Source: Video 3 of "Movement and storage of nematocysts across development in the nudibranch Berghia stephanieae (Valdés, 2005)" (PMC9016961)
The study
This sea slug eats the anemone Exaiptasia diaphana, which contains symbiotic dinoflagellates, and stores the anemone's stinging organelles (nematocysts) in a sac, the cnidosac. In adults it lies at the tip of each finger-like dorsal projection (ceras), connected to the digestive gland by a short channel. The authors study when the cnidosac develops and where nematocysts are selected over other food.

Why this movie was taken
Transparent juveniles allow food particles to be followed in the living animal. An unrelaxed, laboratory-cultured juvenile was given anemone tentacle fragments; once it was eating, the coverslip was pressed down until the digestive gland and cnidosacs were visible. Transmitted-light view, 20X objective, no stain or fluorescent marker described. Brown circles are dinoflagellates, naturally coloured. The cnidosac lies at the far end of a digestive gland branch; cilia occur at the tip and sides of cerata. Single panel; no clock or scale bar is visible in the frames supplied, and the frame interval is not stated.

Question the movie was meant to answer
Where do dinoflagellates from the food go relative to the cnidosac during digestion, and how fast do they move?

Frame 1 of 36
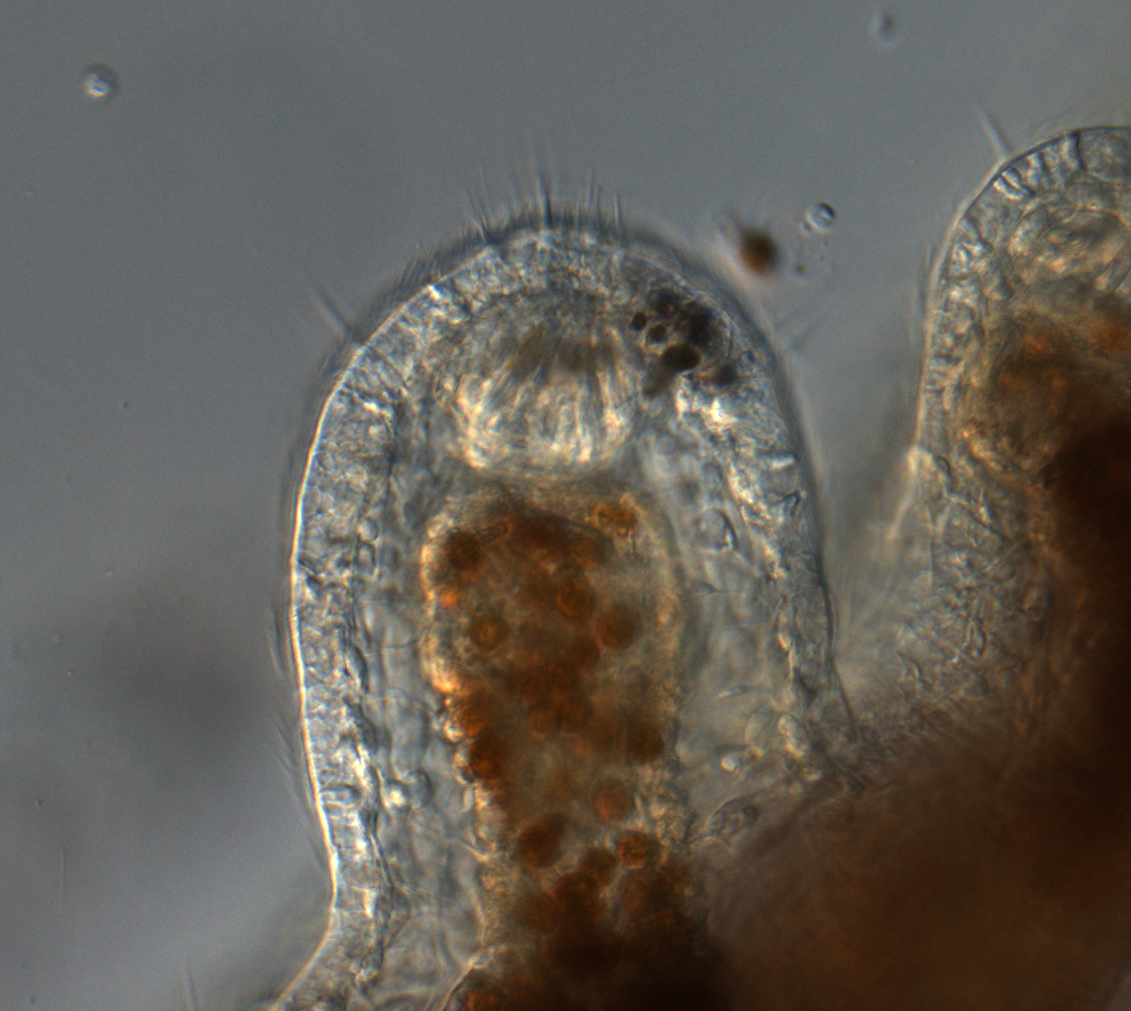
This ceras is a finger of body wall wrapped around a blind branch of the digestive gland, with the cnidosac at its tip. In aeolid nudibranchs generally, muscle contraction and cilia move food through such branches; gland cells take up digestible material, while cnidosac cells (cnidophages) engulf nematocysts passed through a short channel and keep them for defence. The movie asks whether dinoflagellates, which arrive in the same meal, also reach that channel, or are turned back before it.

The juvenile has already eaten: round, brown dinoflagellates, some single and some clumped, fill the gland branch from its base almost to its far end. Beyond them, the cnidosac holds tightly packed, refractile rods aligned roughly along the ceras axis, as expected of stored nematocysts, and no dinoflagellates are evident among them. A pale band of tissue separates the two compartments, so the channel is probably closed or lies outside this focal plane. One still frame cannot tell which algae are free in the lumen and which lie inside gland cells; movement should help separate them. The ciliated epidermis looks intact, with stiff tufts at the tip that are possibly sensory. The dark granules beside the cnidosac are probably pigment in the body wall, separate from the food.

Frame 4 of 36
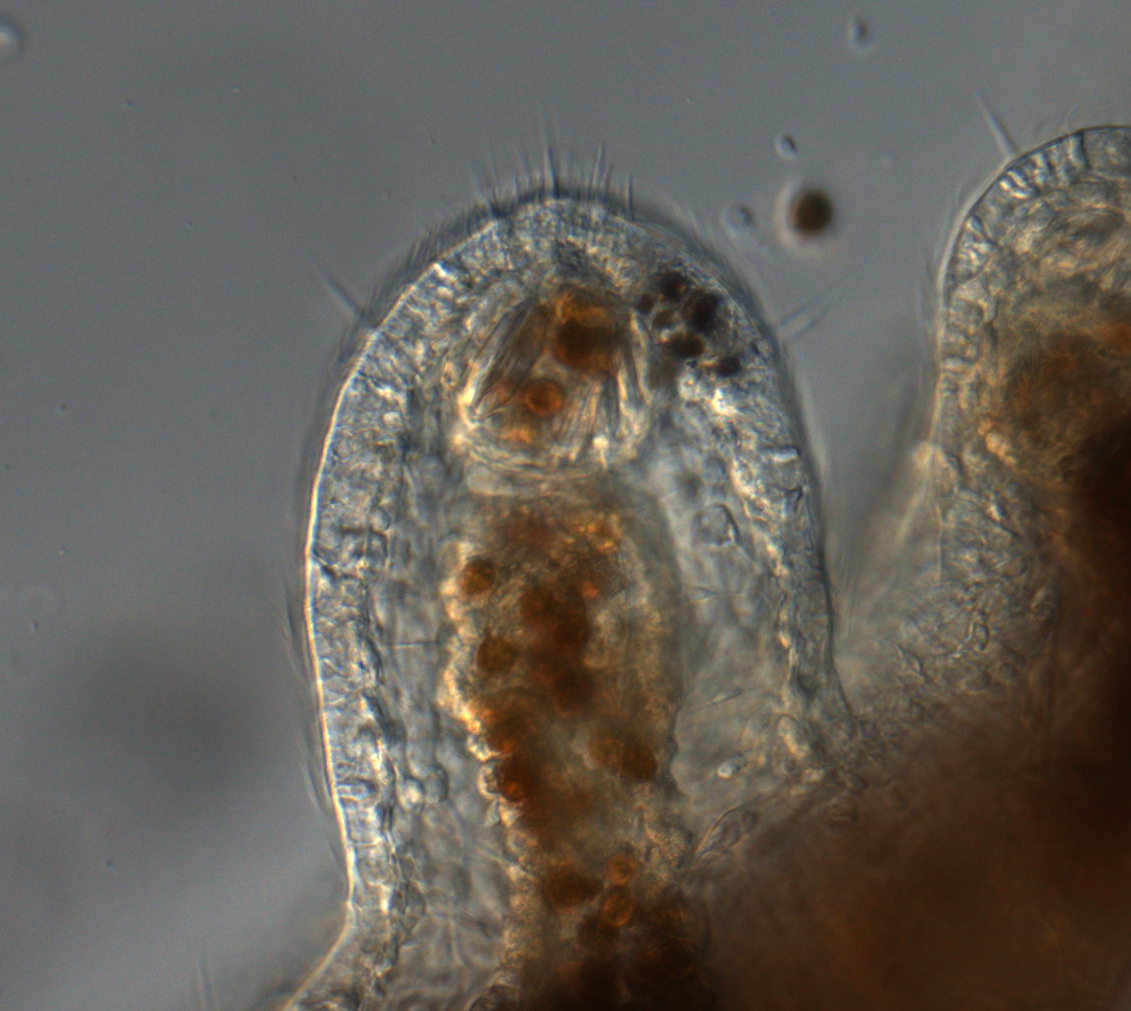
The channel has opened and let food into the cnidosac, so this passage does not exclude dinoflagellates. Brown material first bridges the pale band at the end of the gland branch, then occupies the middle of the sac one frame later. By now distinct round algae lie there, including a clump near the distal end, and the pale band has reappeared behind them, which suggests the channel has narrowed again. Entry took only a frame or two, too abrupt for uptake by cells.

The gland narrows by about a tenth while the sac lengthens by about a tenth, as expected if the gland squeezes its contents into the sac. The whole ceras also slims slightly (about 3%), so body-wall muscle or coverslip pressure could contribute. The nematocysts now lie in bundles flanking the algae. This fits a central lumen lined by cnidophages that hold their nematocysts in place while the lumen fills. Two algae beside the gland wall move with that wall, so they may be lodged there or inside cells, whereas central material rearranges. If selection for nematocysts occurs, it must act at least partly inside the sac.

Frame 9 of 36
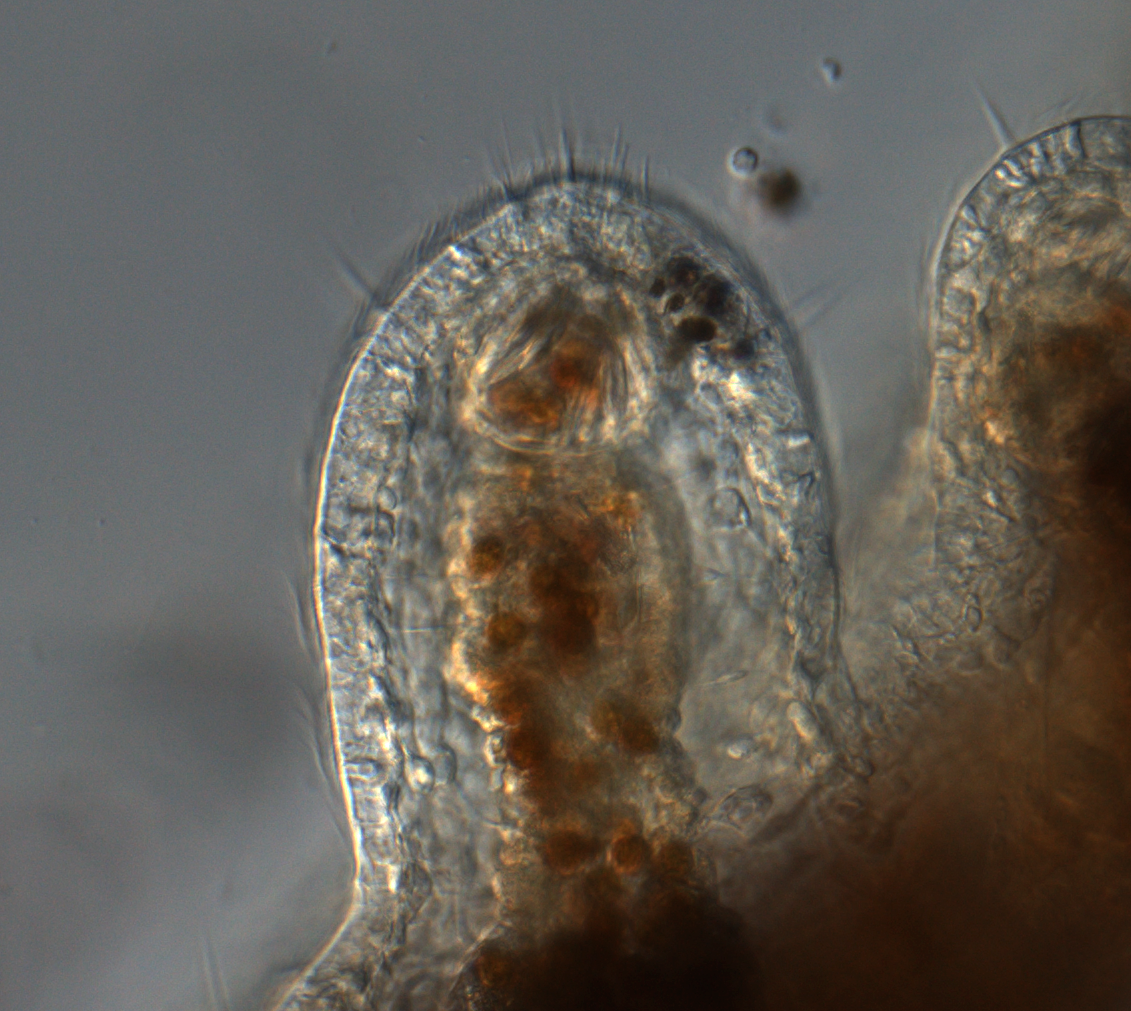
The cnidosac holds its algae for several frames, then appears to contract and push them back toward the gland. While they are held, the gland stays at its narrowest and the sac at its longest, so the squeeze that filled the sac probably persists. A smear of brown food lies at the sac's base, on the gland side, for about three frames and then clears, so the junction is still in use, although whether this material entered the sac or returned is unclear. In the last two frames the sac shortens by about a tenth, the distal clump shifts toward the base, the gland begins to widen, and brown material again appears in the pale band.

The nematocyst bundles remain in the sac and close in over the space the clump occupied. This fits nematocysts held by cnidophages while unbound algae move with the luminal fluid. Muscle around the sac, which sections of this species show to be multi-layered (PMC6234619), probably supplies part of the squeeze, though a focus shift could exaggerate the apparent loss of algae, and expulsion is not yet shown. In the gland, the two algae at the wall still keep their places while the central food rearranges, strengthening the case that they are lodged or intracellular.

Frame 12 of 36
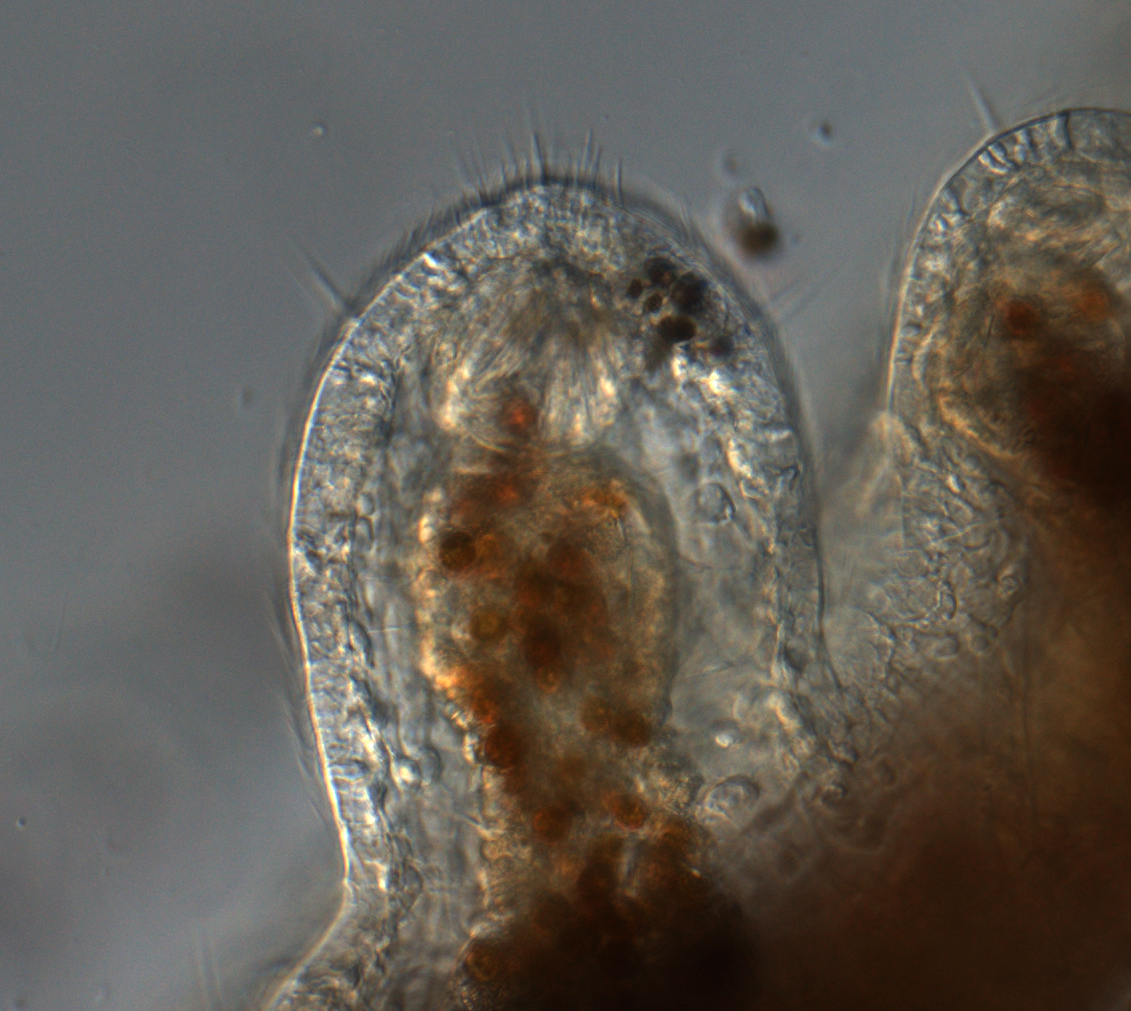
The cnidosac is now emptying its algae back into the digestive gland, which supplies the expulsion that the last note could not show. The clumps first slide toward one side of the sac's base, then brown material stretches through the pale band as a continuous stream. By the end only one obvious alga remains near the exit, while brown food gathers in the adjoining end of the gland. Most of this happens within about two frames, after which the flow slows.

The gland widens by about 7% during the outflow, while the sac, already shortened, loses only a few percent more of its length. A relaxing gland could therefore draw or admit the food, with the sac wall adding a squeeze; the frames cannot separate the two, and coverslip pressure could contribute. The nematocyst bundles stay behind and converge on the vacated lumen, so the sac retains nematocysts while releasing algae, probably because cnidophages hold the nematocysts. The two algae at the gland wall remain beside it throughout. Algae also become distinct farther up the neighbouring ceras, but that animal tissue shifted, so transport there is uncertain.

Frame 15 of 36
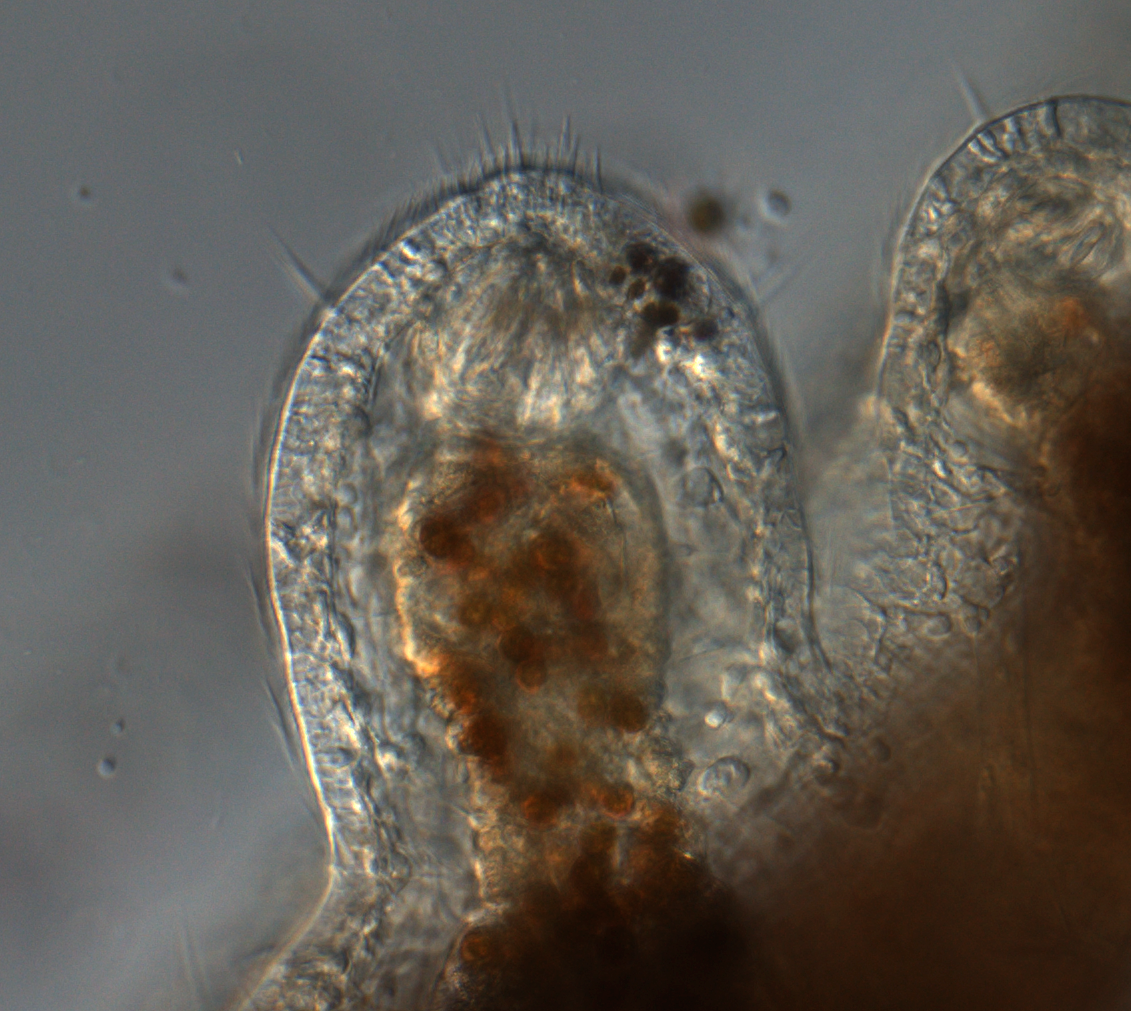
The cnidosac finishes clearing the algae visible in this focal plane: its last obvious alga leaves through the base. It slips toward the gland a little in each frame, sits in the junction, and finally merges with the brown food at the gland's far end. This takes about three frames, slower than the bulk outflow, perhaps because the flow is fading or the narrow channel resists the last particle. Cilia could also carry it.

The nematocyst bundles stay and close the gap where the alga sat. The visit to the sac was therefore temporary for the algae, which supports retention of nematocysts after mixed food enters. It does not show whether any new nematocysts were captured.

The gland keeps widening as it takes the algae back, by another 5%, and is now about as wide as before the sac filled, while the sac's length hardly changes. The final outflow thus accompanies relaxation or refilling of the gland more clearly than a further squeeze of the sac. Some returned algae crowd against the upper of the pair at the wall, which still stays put. In the neighbouring ceras, the gland does the opposite: it empties of most of its brown food and shrinks into a small rounded outline, drawing away from its body wall. Food may be passing between branches, although focus also shifts there.

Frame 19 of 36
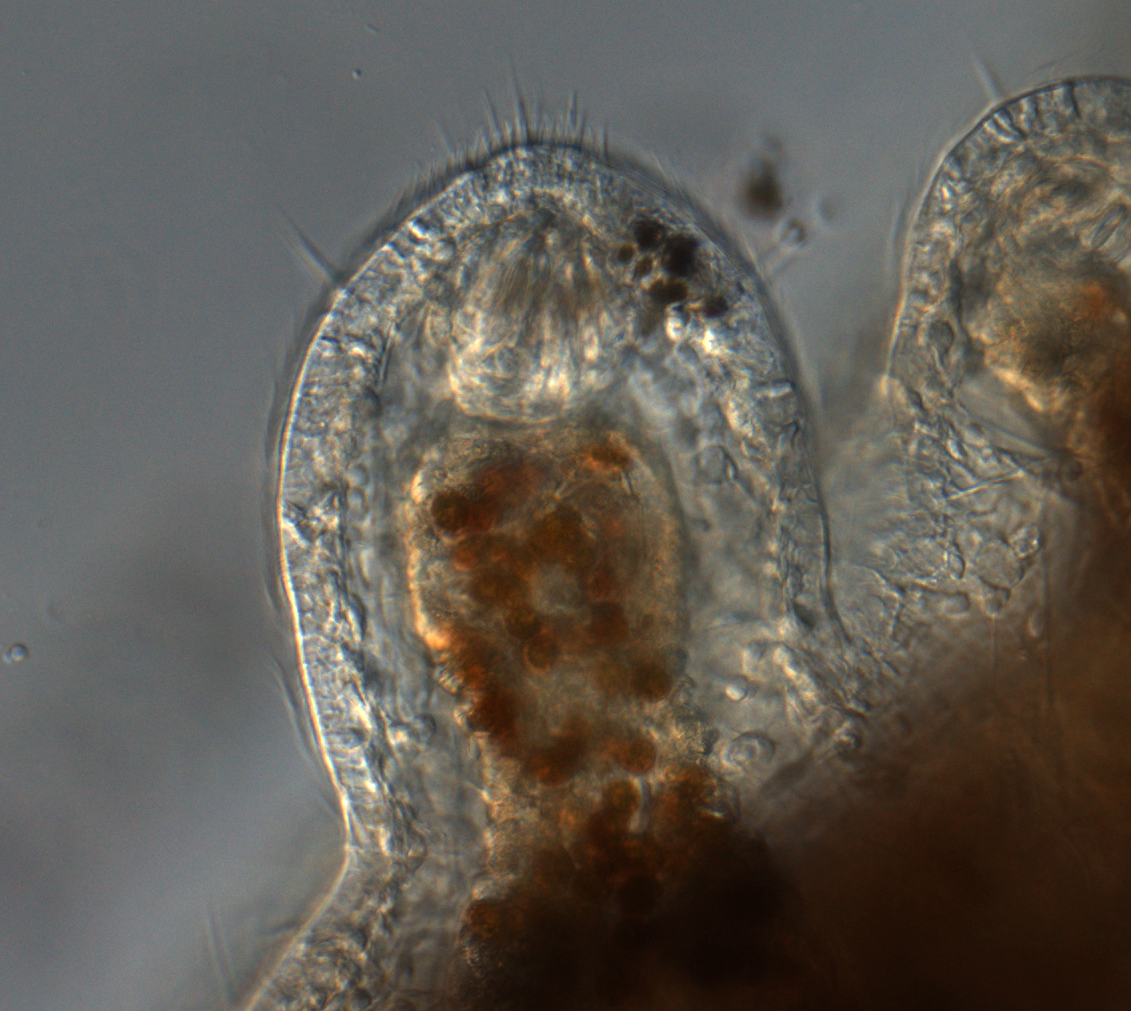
The cnidosac has closed off from the gland while the gland fills further from its base. The sac's base rounds into a smooth, sharply bounded edge within the first two frames, and the brown food that had touched the junction draws back into the gland, leaving the pale band clear. The channel has therefore probably narrowed, perhaps through sphincter-like muscle, though a channel outside the focal plane could look the same. The sac keeps the length it had when it finished emptying, its packed nematocysts remain, and no algae return.

The gland widens a little more, by about 3%, and a small pale space opens among its central algae. The ceras shifts distally throughout. In the last two frames algae at the gland's base advance beyond that shift by well over half an alga's diameter, and others become visible behind them from the body. Food is therefore probably flowing distally into the relaxing branch without crossing the closed junction. The neighbouring branch meanwhile stays small and nearly free of brown food, so it may be supplying some of this inflow. The upper alga of the pair beside the wall keeps its place; returned algae partly hide the lower one.

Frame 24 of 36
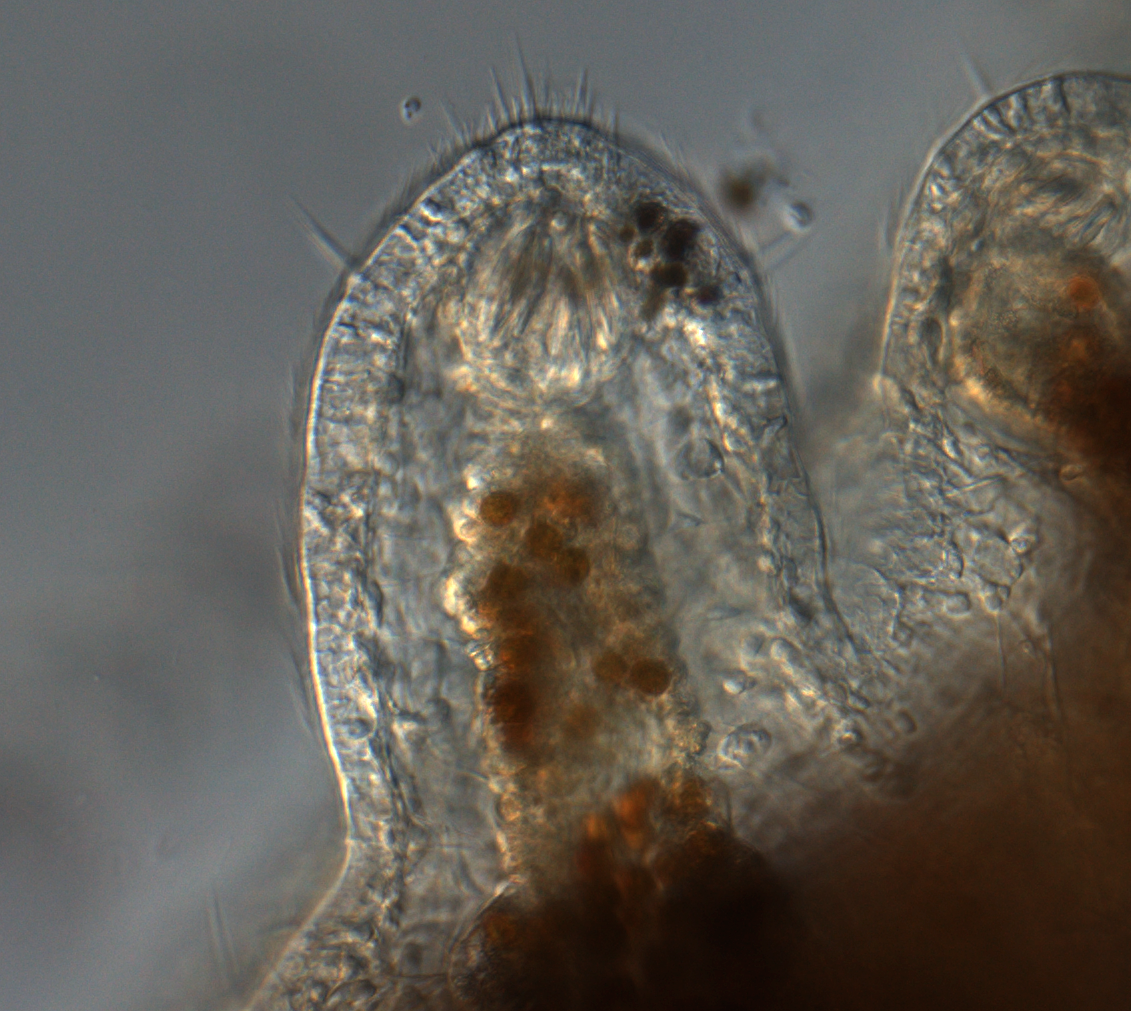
The digestive gland branch is now contracting and emptying its loose food toward the body. It fills for one more frame, then reverses: its rounded end narrows sharply over about two frames, the branch loses about a quarter of its width, and the wall facing the free side of the ceras buckles into bulges, probably gland cells bunching as muscle shortens around them. Central algae first rearrange, then stream toward the base, leaving a paler lumen. The food that flowed in from the base is thus sent back, away from the cnidosac. The ceras also becomes slimmer and slightly longer, so body-wall muscle or coverslip pressure may contribute.

Algae along both sides stay behind, including a pair at the wall facing the neighbouring ceras, past which the loose food streams. Resisting this outflow strengthens the case that some are intracellular or lodged between cells. The neighbouring gland rounds out again and regains some brown food at the same time, again opposite to this branch.

The cnidosac keeps its nematocysts and admits no visible algae. Its smooth base becomes less distinct and tapers toward the narrowed gland tip, so the junction is changing shape, perhaps beginning to open, or just being stretched.

